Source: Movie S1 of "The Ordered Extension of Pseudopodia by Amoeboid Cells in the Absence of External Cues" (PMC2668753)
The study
The authors follow starved Dictyostelium discoideum amoebae moving without external cues such as a chemoattractant gradient. They treat each pseudopod as a vector with a start, an end, a direction and a time, and ask how pseudopod extension relates to the path of the cell. Signalling mutants are studied elsewhere in the paper.

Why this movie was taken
It is the example recording cited for the track of one typical cell, starved for 5 h and moving in buffer; that track covers 14 min. The strain is not stated for the movie but is probably wild type AX3. Single grey panel, transmitted light (phase contrast), no fluorescent marker. Black arrows are drawn on the images; they are most likely the tracking software's marks for pseudopodia, from start to end position of growth. Other cells without arrows are also in view. Recordings were made at 1 frame per second with a 20x objective; the interval between frames in this file is not stated, many frames are duplicates, and there is no clock or scale bar.

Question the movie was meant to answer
Where, when and in what direction does a cell extend pseudopodia as it moves without external cues, and how does its path relate to them?

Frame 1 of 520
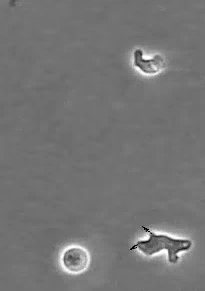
The system is the crawling machinery of starved Dictyostelium amoebae. From other work, branched actin polymerisation, nucleated by Arp2/3 under SCAR, Rac and Ras (PMC7465517), pushes out pseudopodia, while myosin II contracts the rear and sides, restrains lateral protrusion and pulls the body forward. By 5 h of starvation these cells are usually becoming polarised and competent for cAMP chemotaxis. With no gradient supplied, the cell's own excitable cortex has to choose where the next pseudopod forms, and the recording tests how those choices build a path.

The tracked amoeba is already elongated and branched. Two arrows diverge from one end, next to short projections, which marks that end as the probable front, with two pseudopodia competing or following one another. The arrow tips lie beyond the cell margin, so this growth is probably not yet complete. The opposite end is narrow and probably the rear; the stubby side branch could be an older pseudopod being withdrawn, but one frame cannot show whether it is growing or shrinking.

Its neighbours differ: one is bent, with a single blunt, phase-dark projection, and another is round with an even bright halo, so it is thick, poorly spread and apparently unpolarised. Starvation alone therefore has not put all these cells in the same motile state.

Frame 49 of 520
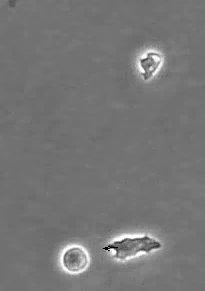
The tracked amoeba advances about half a body length by renewing pseudopodia at the same end, confirming that end as the front. Successive marked extensions diverge to either side of the cell axis and the last points nearly straight ahead, so the turns partly cancel and the path stays fairly straight. This fits new actin bursts starting beside recent ones, where the cortex is probably still primed, though no actin or signalling marker is present to show it.

The flank pseudopod grows to about its arrow tip, but the body does not follow; it falls behind the advancing front and shrinks to a nub. The stubby rear branch is withdrawn, as suspected, and the tail follows the front at about the same pace. Myosin II contraction probably drives both, leaving a streamlined cell.

The bent neighbour withdraws its blunt projection and extends another on the opposite side, with little net travel. The round cell stays inactive. Protrusion alone therefore does not make a path; it must be repeated at one end.

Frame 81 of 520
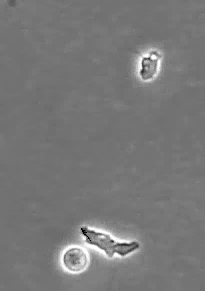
The tracked amoeba now turns by extending successive pseudopodia to the same side, each starting at the existing front. It grows along the straight-ahead mark, then along one tilted to one flank, then along a steeper one whose tip it has just reached. The two latest turns therefore add up, where earlier ones partly cancelled. Primed cortex beside the last actin burst could explain this, but the turn also carries the front around the round cell, so physical obstruction or contact cannot be excluded.

The body reorients from front to back: the leading half lies along the new direction while the rear half keeps the old one, bending the cell. Bulges on the opposite flank stay almost fixed on the substrate as the cell slides past, probably old pseudopodia still attached. The tail retracts faster late in the interval, consistent with adhesion release and myosin II contraction.

The bent neighbour draws in its projections and becomes compact without travelling; the round cell remains inactive.

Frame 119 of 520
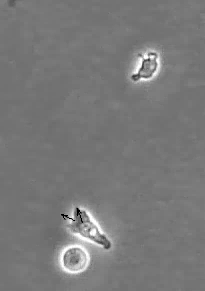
The tracked amoeba stops adding turns on one side and alternates instead. It makes a short extension back toward the other flank, then a larger pseudopod along the earlier turn, then a broad, pale lobe on the opposite side, leaving a split front. A third mark between these lobes is still unfilled. Two actin-rich domains are probably competing for the same front, and which one wins cannot yet be told.

Front and rear are not tightly coupled. The leading edge nearly stalls before the larger pseudopod surges forward, while the tail retracts throughout, so the cell straightens, shortens and becomes wedge-shaped. Sustained myosin II contraction would explain this. The old flank bulges are absorbed.

Phase-bright vesicles, perhaps macropinosomes or contractile vacuoles, appear near the front and stay almost fixed over the substrate as the cell moves past.

The bent neighbour extends and shortens a thin projection, then pushes out a knobbed one elsewhere, without travelling. The round cell stays inactive.

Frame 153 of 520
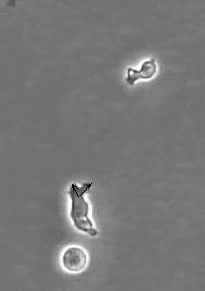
The tracked amoeba resolves its split front in favour of the lobe continuing the earlier turn. The losing side lobe grows only a thin spike along its mark, which is then withdrawn, and a new extension fills the cleft beside the winner. The two actin domains may have been competing for shared activators or membrane tension.

The front gains little until the spike is withdrawn, then surges forward, while the tail retracts more steadily. The cell therefore elongates and bends, its front half along the new heading and its knobbed tail along the old one. Because the turn continues as the cell pulls clear of the round neighbour, obstruction now seems a weaker explanation for this phase.

The front then splits again: one pseudopod continues the turn and a second forks to the other side. Both reach their marks, and neither dominates yet.

The vesicles now lie near the rear, mostly because the cell has slid past them. The bent neighbour spreads its knob into a forked lobe behind a narrow neck, but its body stays put; the round cell remains inactive.

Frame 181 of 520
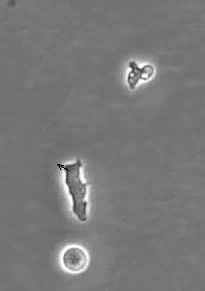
The tracked amoeba again resolves a split front by backing one branch. Growth shifts to a new extension almost straight along the body, starting beside one fork, while the other fork thins to a spike. Little ground is gained until that spike collapses; the chosen branch then swells into a broad lobe, passes its mark and carries the front forward. The same sequence occurred at the previous split, which supports competition between actin domains, although these images cannot show its molecular basis.

The spike's remnant stays fixed over the substrate as the cell slides past, probably still adhering like a retraction fibre. The tail advances steadily but less far than the front, so the cell lengthens and straightens. A bright vesicle near the front appears and vanishes before the surge, possibly a macropinosome or contractile vacuole.

The front now broadens, with a new mark pointing to the flank opposite the lost fork, not yet filled.

The bent neighbour enlarges its lobe and adds a projection, probably as cytoplasm flows through the neck, without clear travel. The round cell stays inactive.

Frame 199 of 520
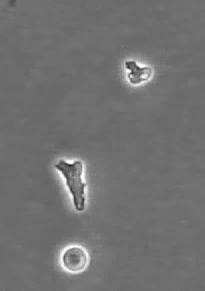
The tracked amoeba puts its growth into a single sideways pseudopod, while forward advance nearly stops. The extension starts at one corner of the broad front, fills its mark and ends slightly beyond it, on the flank opposite the lost fork. It thus splits off from the existing front, and its side again alternates with that of the abandoned branch. The other front corner keeps its place but blunts from a spike into a rounded lobe, leaving a concave edge between two candidate fronts. Actin polymerisation has probably shifted to the new corner, but the body has not yet turned to follow it.

The tail retracts steadily and narrows, so the cell shortens into a wedge; myosin II contraction probably drives cytoplasm forward. The flank remnant stays nearly fixed on the substrate and shrinks, consistent with persistent adhesion.

The bent neighbour withdraws its lower limb and extends its knobbed projection sideways, becoming more compact without clear travel. The round cell stays inactive.

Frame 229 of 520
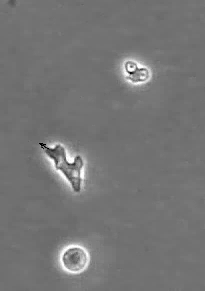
The tracked amoeba reverses its choice of front: it first invests in the blunted corner, then restarts the sideways branch and commits to that one. The blunted corner regrows into a lobe that reaches about its mark, so its rounding was a pause, not a loss. The rival branch meanwhile blunts, then sends out a dark extension that surges late as the first lobe stops growing and shortens to a nub. Branch length alone therefore did not decide the winner; renewed actin polymerisation at the tip probably did. The winner then forks itself, and a fresh mark continues the new heading.

The tail retracts fastest early and more slowly later, while a thin flank fibre stays fixed on the substrate, probably still adhering. A bright vesicle in the winning branch disappears before the late surge, possibly a contractile vacuole emptying, though it may only have moved out of focus.

The bent neighbour's knob rounds up on a narrow neck as a phase-bright, dark-rimmed body fills it, beside smaller bright bodies in the rest of the cell. A fluid-filled vacuole could be swelling there, or the knob could be thickening and lifting off the substrate. The round cell stays inactive.

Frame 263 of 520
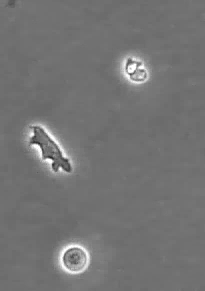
The tracked amoeba commits to the winning branch and holds its heading with closely spaced pseudopodia at one front, all aimed roughly forward. The fork's marked branch thins to a spike and is withdrawn, while the lobe beside it broadens. A new pseudopod then starts on that lobe's shoulder and fills its mark, another starts beside it and steers slightly back, and a short extension follows at the opposite corner. The front ends as two thin-tipped points, neither yet dominant. Actin polymerisation is probably restarting repeatedly in cortex still primed by the previous burst.

The losing lobe is absorbed into the body as the tail retracts, fitting continued myosin II contraction. One flank is drawn into concave arcs between points that stay fixed on the substrate, suggesting tension between adhesions; the rearmost point becomes a blunt prong beside the tail. The vesicle near the tail is finally lost, perhaps by emptying or leaving focus.

The bent neighbour's bright knob sprouts small projections without travel; the round cell stays inactive.

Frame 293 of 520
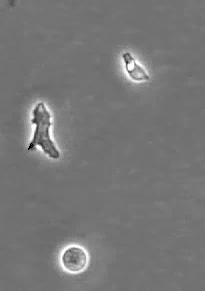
The tracked amoeba turns sharply by favouring one of its two front points, then replaces that curved extension with a pseudopod that sets an intermediate heading. The chosen point grows back across the old axis, fills its mark and ends in a thin spike, bending the cell. The spike is then lost, the front squares off, and the next pseudopod grows from its edge to about its mark. Opposite turns thus partly cancel again. Small knobs on both sides of the front hold their place as it passes, probably adhering.

The losing front point stays nearly fixed, becoming a flank as the cell turns, and then sends out a marked pseudopod pointing obliquely rearward. The body does not follow, so actin polymerisation away from the front has not redirected it. Tail retraction, probably driven by myosin II, absorbs the rear prong and makes this projection stand out more.

The bent neighbour becomes a spindle, with a dark projection at one end and a point at the other, perhaps starting to polarise, but without clear travel. The round cell stays inactive.

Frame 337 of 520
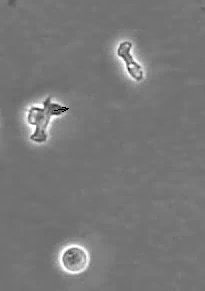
The tracked amoeba abandons a tight turn and opens a new front on the outer side of its own bend. Its leading end first hooks to one flank, filling its mark, and a second pseudopod forms on the same side within the bend. The two curl around a bright gap that closes, leaving a pale, rounded lobe with small phase-bright patches inside; the lobes may simply have merged, or part of the gap may have been engulfed as in macropinocytosis, which no fluid marker here can show.

Protrusion then switches flank: small spikes appear on the outer shoulder, and one is soon followed by a large, dark pseudopod that reaches nearly to its mark. Cortex facing the curled lobe was probably less inhibited. The site lies about one pseudopod length from where the tip stood before the hook, so this may be a return to formerly active cortex rather than a truly de novo pseudopod. The body has not yet followed.

Meanwhile the tail shortens until it merges with the rearward projection into a two-cornered foot, probably through myosin II contraction. The cell becomes compact with little net advance.

The bent neighbour lengthens its dark projection into a swollen lobe and rounds off its opposite point, becoming dumbbell-shaped, more clearly polarised and slightly displaced toward the lobe. The bright body behind its projection shrinks without any bright knob remaining, which fits a vacuole emptying better than a raised knob. The round cell stays inactive.

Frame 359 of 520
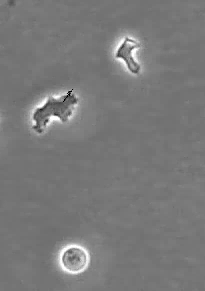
The tracked amoeba turns its outer-flank pseudopod into the new front, and the body now follows it out of the abandoned turn. The dark extension fills its mark and thickens. It then splits: one pseudopod grows from its outer corner to about its mark, and another starts on the inner flank, pointing almost sideways. The inner one reaches its mark only as a thin spike, which shortens into a broad, ragged lobe. The outer tip persists, and a steeper mark beside it is not yet filled, so the next bias is probably outward.

The old curled lobe is absorbed late and the two-cornered foot shrinks to a knobbed tail, leaving an arched, evenly dark cell. Myosin II contraction has probably pushed cytoplasm forward after the new front was established. The small spike on the outer shoulder stays nearly fixed and shrinks to a point, probably at an adhesion.

The bent neighbour broadens its upper lobe into an angular front with a thin side arm while its opposite end shortens, giving slight displacement toward that front. The round cell stays inactive.

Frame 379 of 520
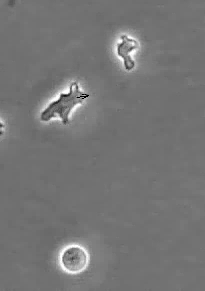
The tracked amoeba first extends outward, as the pending mark suggested, then switches sides. The outer pseudopod passes its mark but narrows to a dark-tipped spike as the ragged front edge beside it smooths. A new pseudopod then starts at the spike's base, pointing back toward the inner flank, and has only partly filled its mark. Again the new extension arises beside a recent one and reverses its turn, which fits actin polymerisation restarting in neighbouring primed cortex. The spike becomes a blunt, bright-centred finger, probably thickening or lifting off the substrate, but it is not yet withdrawn.

The abandoned inner lobe shrinks to a prong that stays nearly fixed as the margin ahead of it becomes concave, suggesting tension pulling against an adhesion. The knobbed tail retracts into a smooth, rounded end, probably through myosin II contraction, and the cell straightens.

The bent neighbour continues shortening its rear and rounds its angular front, with slight forward displacement. Another cell enters at the field's edge; the round cell stays inactive.

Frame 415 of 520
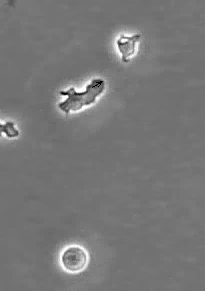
The tracked amoeba reverses its turn twice, then settles on an intermediate heading. The inward pseudopod spreads into a broad, pale lobe that fills its mark, while the outer finger rounds up and sinks to a nub. The front squares off, and a new pseudopod grows from its outer corner as a thin, forked spike, while a smaller point at the inner corner fades. The next extension starts beside the spike and swells late into a dark lobe that fills its mark. Closely spaced actin bursts on alternating sides again keep the path fairly straight.

The inner prong holds its place while the tail advances, then quickly shrinks to a thin fibre, consistent with adhesion release under myosin II tension. The outer nub also stays nearly fixed and sends a dark spike rearward, probably minor local actin growth that does not steer the body.

The bent neighbour retracts its rear further and widens its front into two corners, one extending an arm; it becomes compact with little front advance. The newly arrived cell crawls farther in; the round cell stays inactive.

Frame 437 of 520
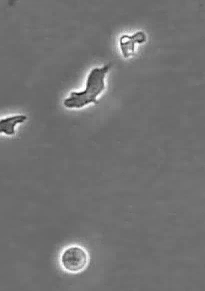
The tracked amoeba starts its next pseudopod on the outer shoulder of the lobe it has just completed, turning outward again. The front first squares off with little advance. A marked extension then grows dark and narrow from that shoulder and swells late into a broad leading half whose pointed tip reaches about the mark. Actin polymerisation probably restarts in neighbouring primed cortex. Because the new heading leads toward the bent neighbour, a local signal such as secreted cAMP cannot be excluded, though earlier alternating turns need no such cue.

The outer nub's rearward spike shortens, the cleft between it and the tail closes, and the bright-centred nub is absorbed late, supporting its reading as minor growth that does not steer. The inner fibre is lost early and the tail advances less than the front, so the cell lengthens and bends.

The bent neighbour's arm rounds into a knob on a narrow neck, without clear travel. The newcomer replaces a short point with a long forward pseudopod on its other side; the round cell stays inactive.

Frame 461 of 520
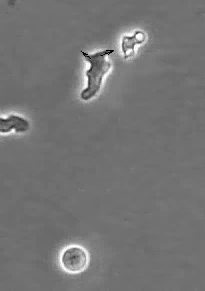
The tracked amoeba reverses its outward turn, then splits its front again. A new pseudopod starts beside the pointed tip, on the shoulder facing away from the bent neighbour, and fills its mark. The older tip meanwhile becomes ragged and curls inward; the bright gap between them shrinks as the front squares off, probably as the two lobes merge, though macropinocytic uptake cannot be excluded. Turning away from the neighbour weakens the idea that it was steering this cell.

The new lobe then darkens and begins two opposed pseudopodia, which do not grow in step. The one pointing toward the neighbour quickly extends along its mark as a dark edge, while the other has only started and is still short of its tip. Attraction toward the neighbour is therefore still possible. Actin polymerisation has probably restarted on both sides of the latest burst.

The tail retracts fastest during the reversal and slows as the front forks, straightening the cell; the flank spike is absorbed.

The neighbour's knob becomes a bright sphere, from a swelling vacuole or from thickening and lifting, without clear travel. The newcomer's long pseudopod broadens into a blunt front as its side limb shrinks; the round cell stays inactive.

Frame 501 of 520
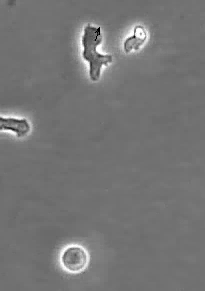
The tracked amoeba resolves its fork against the branch facing the bent neighbour. That branch first thins into a long spike whose tip nearly reaches the neighbour; the spike then frays, its upper strand is lost and a lower one is left as a ragged side arm. Meanwhile the opposite branch, slower at first, swells to its mark, and a new pseudopod starts on its inner shoulder, surges to about its own mark and carries the front forward. A further short extension beside it tilts slightly back toward the neighbour and is also filled. As at an earlier fork, the longer branch lost, and renewed actin growth on its rival set the path. Its loss further weakens the idea of attraction; inhibition by contact is possible, but no contact is resolved.

The losing arm draws back only slightly as the body passes, probably still adhering. The tail retracts fastest before the forward surge, then slows, so the cell lengthens.

The neighbour becomes compact, losing one bright swelling but keeping its knob. The newcomer's front breaks into small points, then rounds up with little advance; the round cell stays inactive.

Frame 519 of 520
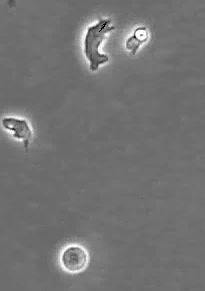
The tracked amoeba turns again toward the bent neighbour, adding this turn to the slight tilt before it. Its front first squares off, with small spikes and little gain. A new pseudopod then starts at the inner corner, beside the last extension, and grows obliquely to about its mark; a thin unmarked spike appears late next to it. Actin polymerisation probably restarted in neighbouring primed cortex. The turn keeps attraction to the neighbour possible, but the earlier swings both toward and away still do not require it.

The losing side arm shortens slightly and smooths but keeps its place while the tail retracts to a nub beside it, forming a two-pronged rear and an arched cell. Myosin II contraction against a persistent adhesion would explain this.

The neighbour keeps its bright knob and draws its body into a thin point opposite it, with little travel. The newcomer pulls its rear into view and extends a dark, narrow projection sideways from its front, probably beginning a turn. The round cell stays inactive.

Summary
Starved Dictyostelium amoebae crawl by pushing out pseudopodia and retracting the rear; from other work, these rely on Arp2/3-driven actin and myosin II (PMC7465517). The tracked cell kept one main front for most of the movie and travelled about four body lengths net. It ran fairly straight (frames 1–49), then added same-side turns around the round cell (49–81). It then forked repeatedly, and one branch won while the other was withdrawn or absorbed (119–153, 153–181, 199–263, 461–501). A tight turn ended when a new front opened on the outer flank (293–337) and the body followed it (337–359). Extensions that often switched sides then carried the cell toward the bent neighbour and alongside it (359–519). Tail retraction continued but was not locked to front advance, so the cell alternately lengthened and shortened. The bent neighbour protruded often; it crept about half of the tracked cell's length overall, mostly while it was elongated or had a broad front (293–415). The round cell never protruded. Protrusion therefore gave a path only when it was repeated at one end.

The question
The movie answers this partly. Of about 45 marked pseudopodia, all but a handful began at the existing front, often on the shoulder of a recent one (49, 229–263, 379–437). Opposite-side extensions partly cancelled and kept the path fairly straight (1–49, 359–415), while same-side extensions turned the cell (49–81). Successive marks differed by about 58° (median) and switched side about 70% of the time. From other work, 5 h starved cells mostly split pseudopodia at about 55° and alternate sides in 77% of splits (PMC2920832). In this one cell, however, marks shuffled into random order alternate 47–74% of the time, so the movie alone does not establish an alternation rule. The body followed only some pseudopodia: losing forks (153, 181, 501) and a rearward extension (293) did not steer it. The outer-flank pseudopod (337) shows that the front can also shift flank, perhaps by a return to formerly active cortex. The frame interval is unknown, so timing is only relative, and neighbours mean cues cannot be fully excluded.

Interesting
1. Forward advance stalled during forks and resumed as one branch withdrew (119–181), and a longer branch could lose (199–229, 461–501). The branches may compete through membrane tension, shared activators or a finite actin pool, as one model assumes (PMC12088397). I am fairly sure of the pattern, not the mechanism. Image LifeAct and a Ras or PIP3 reporter, and alter tension by aspiration or osmotic shift.

2. Abandoned pseudopodia stayed nearly fixed on the substrate while the body passed, then shrank or released (359–415, 501–519). They may be lingering adhesions that shape the rear. From other work, actin is lost first and myosin accumulates just before such a pseudopod retracts (PMC7877599). I am moderately sure of the adhesion reading. Use interference reflection and traction force microscopy, with talin or myosin II mutants.

3. The bent neighbour swelled bright, sharply bounded bodies in its knobs. The first shrank away inside the cell as it elongated (235–343), which suggests a vacuole more than a lifted knob; another formed later (445–519). The round cell kept its radius although its granules kept moving. Weak adhesion, unstable polarity, different developmental state, osmotic stress or poor health could explain these cells; I am unsure which. Combine a viability dye, a contractile vacuole or fluid-uptake marker, a developmental reporter such as csaA and adhesion imaging in many cells.

